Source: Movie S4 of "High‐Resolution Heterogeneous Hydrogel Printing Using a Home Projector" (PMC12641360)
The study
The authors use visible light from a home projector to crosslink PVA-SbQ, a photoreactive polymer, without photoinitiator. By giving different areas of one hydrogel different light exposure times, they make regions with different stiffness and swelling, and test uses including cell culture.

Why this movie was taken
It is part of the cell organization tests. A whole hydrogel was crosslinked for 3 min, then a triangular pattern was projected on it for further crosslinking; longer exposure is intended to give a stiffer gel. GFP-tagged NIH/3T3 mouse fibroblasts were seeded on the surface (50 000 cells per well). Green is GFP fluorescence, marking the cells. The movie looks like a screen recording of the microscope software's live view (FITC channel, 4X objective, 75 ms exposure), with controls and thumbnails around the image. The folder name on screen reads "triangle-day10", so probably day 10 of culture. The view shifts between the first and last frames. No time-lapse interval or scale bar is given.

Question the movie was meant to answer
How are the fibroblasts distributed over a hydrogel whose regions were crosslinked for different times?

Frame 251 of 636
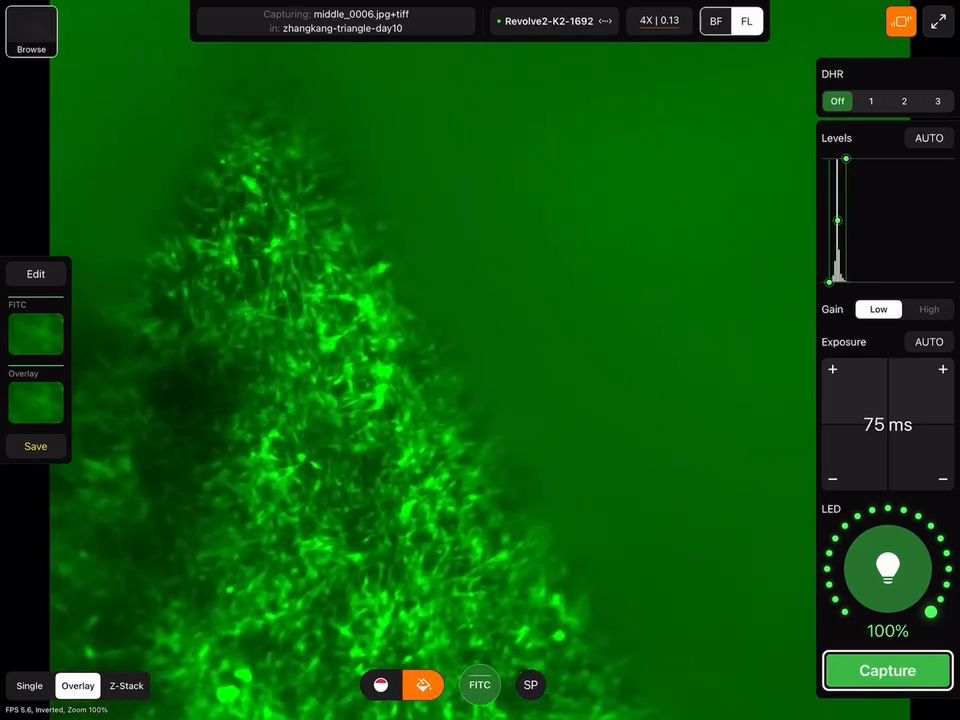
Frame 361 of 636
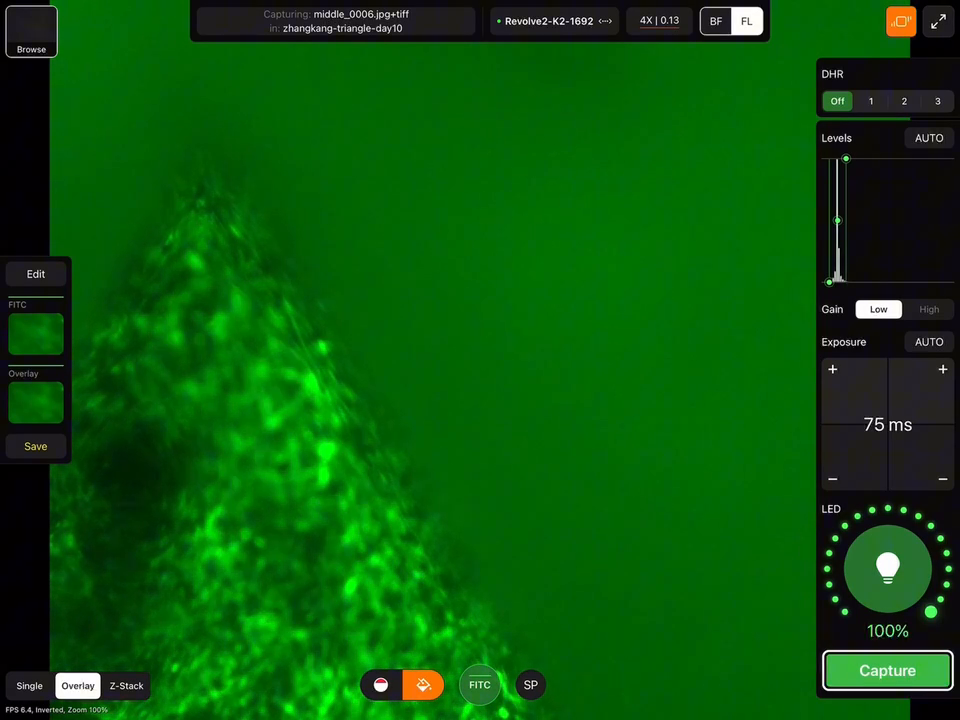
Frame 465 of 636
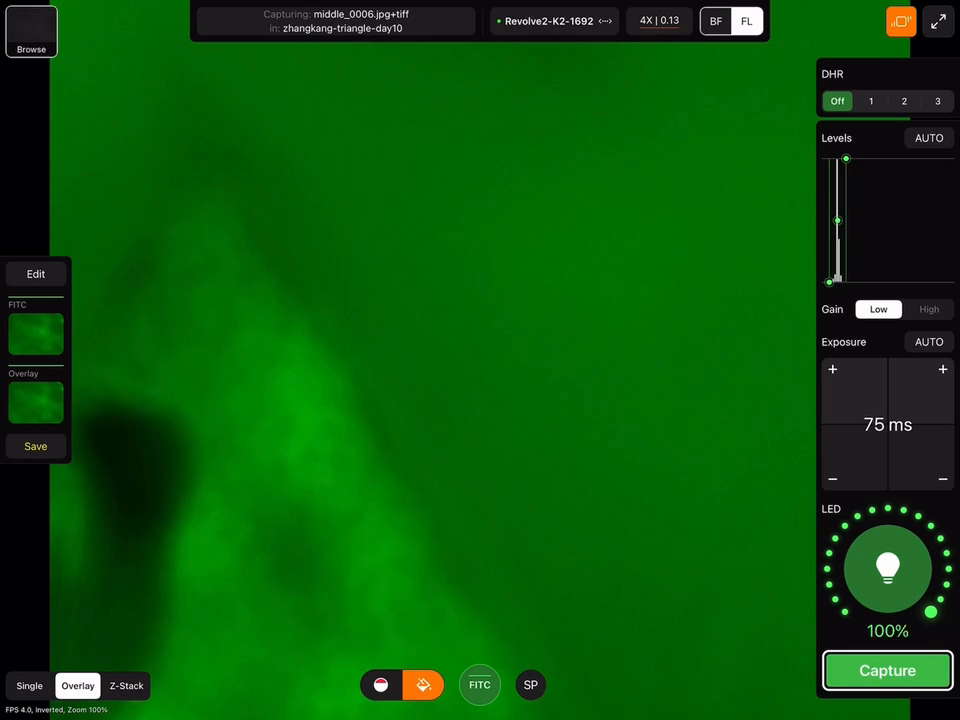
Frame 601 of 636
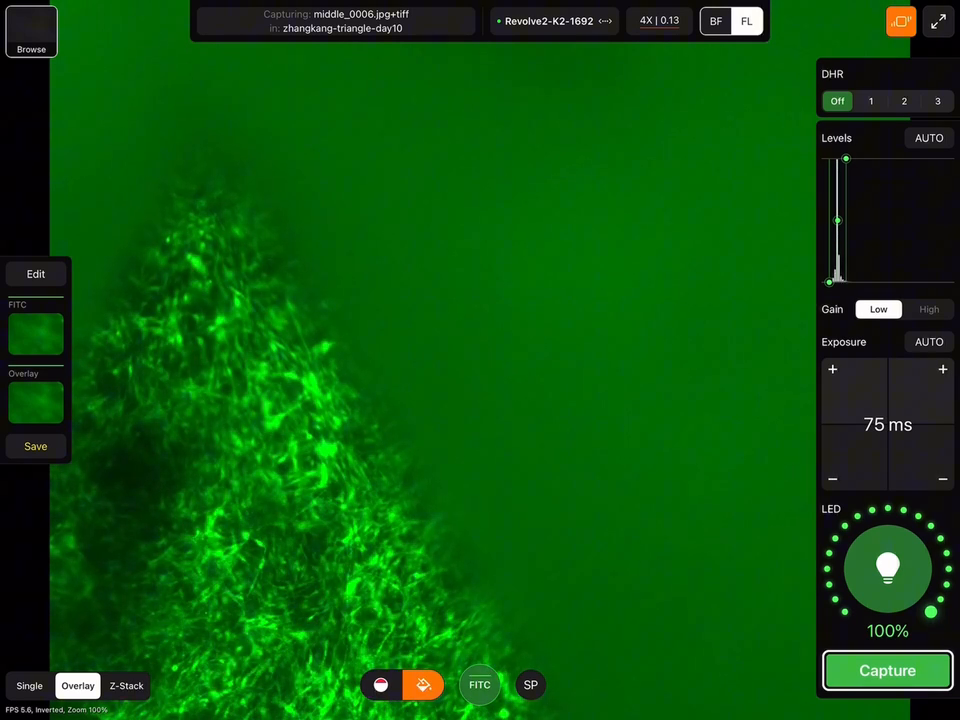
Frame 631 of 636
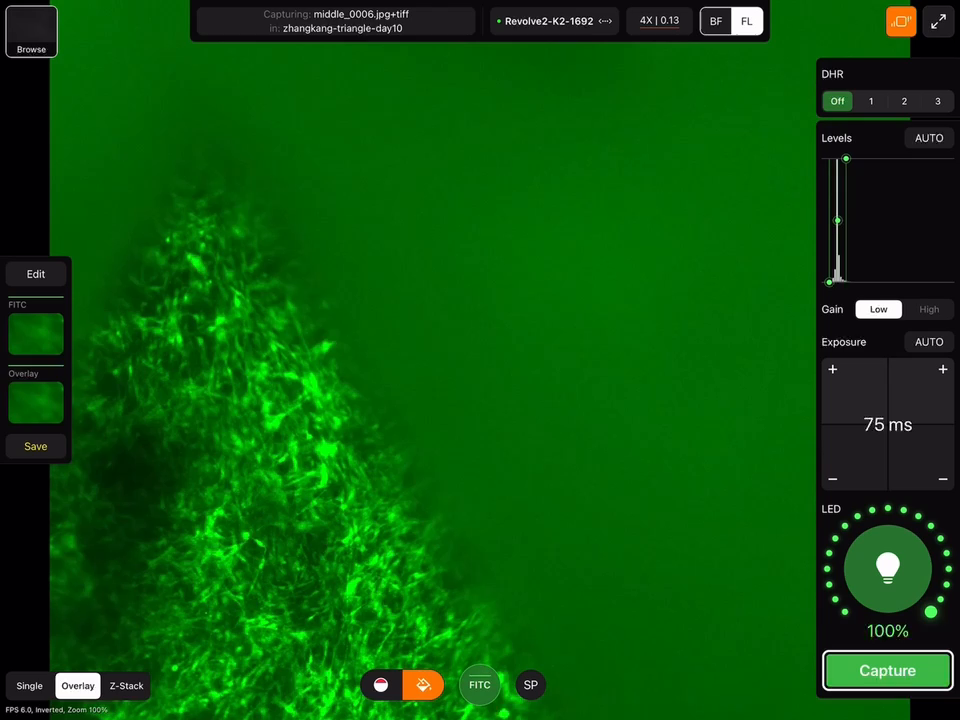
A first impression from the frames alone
Border cells show two perpendicular line images either side of a round one as focus changes, the signature of astigmatism from a lens-like gel edge. Seen: at interior focus, border cells form a soft fringe that partly points outward across the edge (307-325, 613-631). As focus moves on, one bright border cell becomes a round spot (361), then a thin streak along the edge (379-397). The order reverses on the return (559-601), while interior cells simply blur. Established: a cylindrical or sloped refracting surface focuses light at two depths with perpendicular streaks. Inference: the printed boundary, or the liquid beside it, acts as a weak cylindrical lens. This goes further than the notes: astigmatism alone could give border cells a different best focus, so the border height step they call fairly sure is less secure. It also warns that edge alignment and elongation scored from single-plane widefield images of patterned gels could be artefacts.

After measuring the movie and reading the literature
Gel border acts like a lens, reshaping cells
At the border of one cell-covered hydrogel triangle, a fibroblast looks stretched across the border, round, or stretched along it depending only on microscope focus, so the border probably bends light and cell direction there cannot be trusted from a single picture.

What could not be done comes first: there is one gel, no beads, no z scale and no surface profile, so the lens proposed here is inferred from its images.

A fibroblast's shape is often read as biology: cells along a border are taken to sense it, cells pointing across to reach over it. At this triangle's border, that shape depends on focus.

From frame 299 the field does not move. One isolated border cell is 2.75 times wider across the edge than along it (frame 321), round at 355, and a streak along the edge at 391 (ratio 0.22); the return reverses it. Its image is smallest when round. With that cell masked, 10 of 10 right-border segments turn toward the edge direction and back, 8 of 10 swapping fully; 2 near the tip never look across-edge. The other flank swaps in 5 of 5 segments about its own axis. The full swap occurs in 1 of 20 interior segments.

The most telling test separates detail by direction. A cell at another height would refocus in both directions together. Here detail across the edge outlasts detail along it in 10 of 10 border segments against 1 of 20 inside. A cylindrical lens lying along the edge would do this. Peak frames agree less cleanly: 7 of 10 border segments in each pass, but 4 of 10 in the near interior on the return.

The bright cell keeps its shape across most stage positions, so the objective is not responsible; isotropic blur does not reproduce the switch. Two crossed cells should look largest midway, not smallest, though this was tested on one cell only.

I therefore support the first reader: astigmatism at this border is very likely. Its source, whether a rounded shoulder, a polymer-density gradient or a fold, is untested; differential swelling makes each plausible. A modest height step may coexist, but different best focus at the border does not demonstrate one.

The paper uses the movie to show that cells stay on the stiffer triangle, which this leaves untouched. Its boundary panels are single-plane, and no optical terms were found in its text. Supplementary pictures could not be displayed. Whether its alignment angles on printed lines are affected was not tested.

The physics is known: curved sample surfaces cause astigmatism, and shaped wells degrade embryo images. Only the setting is new. No other movie can test it. Beads on a cell-free patterned gel would decide it.

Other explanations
1. Height difference alone (about 4%). Predicts both detail directions refocus together; 10 of 10 border segments split. Some height change coexists: along-edge peaks drift from 331 to 349 down the border and 329 to 343 in the interior (a tilt), and along-edge detail fades at 363-377 at the border against 353-375 inside, so a modest step is not excluded.

2. Different cells lying across and along at different heights (about 5%). A crude two-cell model gives a larger image midway (49 to about 120 px); the real one is smallest when round. Tested on 1 cell only; for the other segments this rival is argued against only by its improbability on two flanks.

3. Foreshortened cells on a steep wall (about 3% alone). Does not turn one cell from across to along at nearly fixed position (about 4 px drift).

4. One-sided blocking of light by the edge. May add directional blur, but does not by itself sharpen a cell from 5.3 to 1.55 px across the edge. Not separately modelled.

5. Objective astigmatism or off-axis aberration (about 1%). Axis follows each flank; shape held at 4.3-4.8 by 1.9-2.1 px over field x 324-690 in well-tracked frames, with one exception, frame 221 just after a move (2.9 by 2.1).

6. Motion blur or codec (under 1%). Real motion blur exists at frames 35, 203-205 and 243 but not from 299. Isotropic blur of frame 307 takes border anisotropy only from -0.33 to 0.08, never near +0.59.

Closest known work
PMC6018692 (opened; passages), nearest: curved or tilted sample surfaces give astigmatism and coma, with different sagittal and meridional focus for beads. Same: the physics. Differs: two-photon, dry lens, resin and brain, large index mismatch.

PMC13052483 (opened; passages): refraction at microwell/medium boundaries distorts embryo images, astigmatism listed, wavefront sensed. Differs: moulded wells, no stiffness border or cell direction.

PMC10625123 (opened; passages): light-patterned swelling gives surface relief under fibroblasts. Differs: relief under 1 µm in the passages read, no lensing there.

PMC9364318 (opened; passages): edge alignment in swelling gel scored from confocal images. Differs: no optical artefact in the passages read.

PMC11368818 (not opened; listing): widefield artefacts corrupt microbe size and shape.

What is left as new: the setting only, i.e. apparent fibroblast direction at a stiffness-patterned gel border switching with focus at 4X.

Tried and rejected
Motion blur and drift. Isotropic defocus. Instrument astigmatism by field position and second flank. One bright cell dominating, by masking and segmenting. Two crossed cells, by midway area, 1 cell. Pure height step, by the two detail directions in border and interior segments. Automatic edge fits were noisy (49-65% inliers); the line was checked by eye. Template tracking failed at frames 99, 153-213 and those values were ignored. Physical focal separation not calculated: no z or pixel calibration.

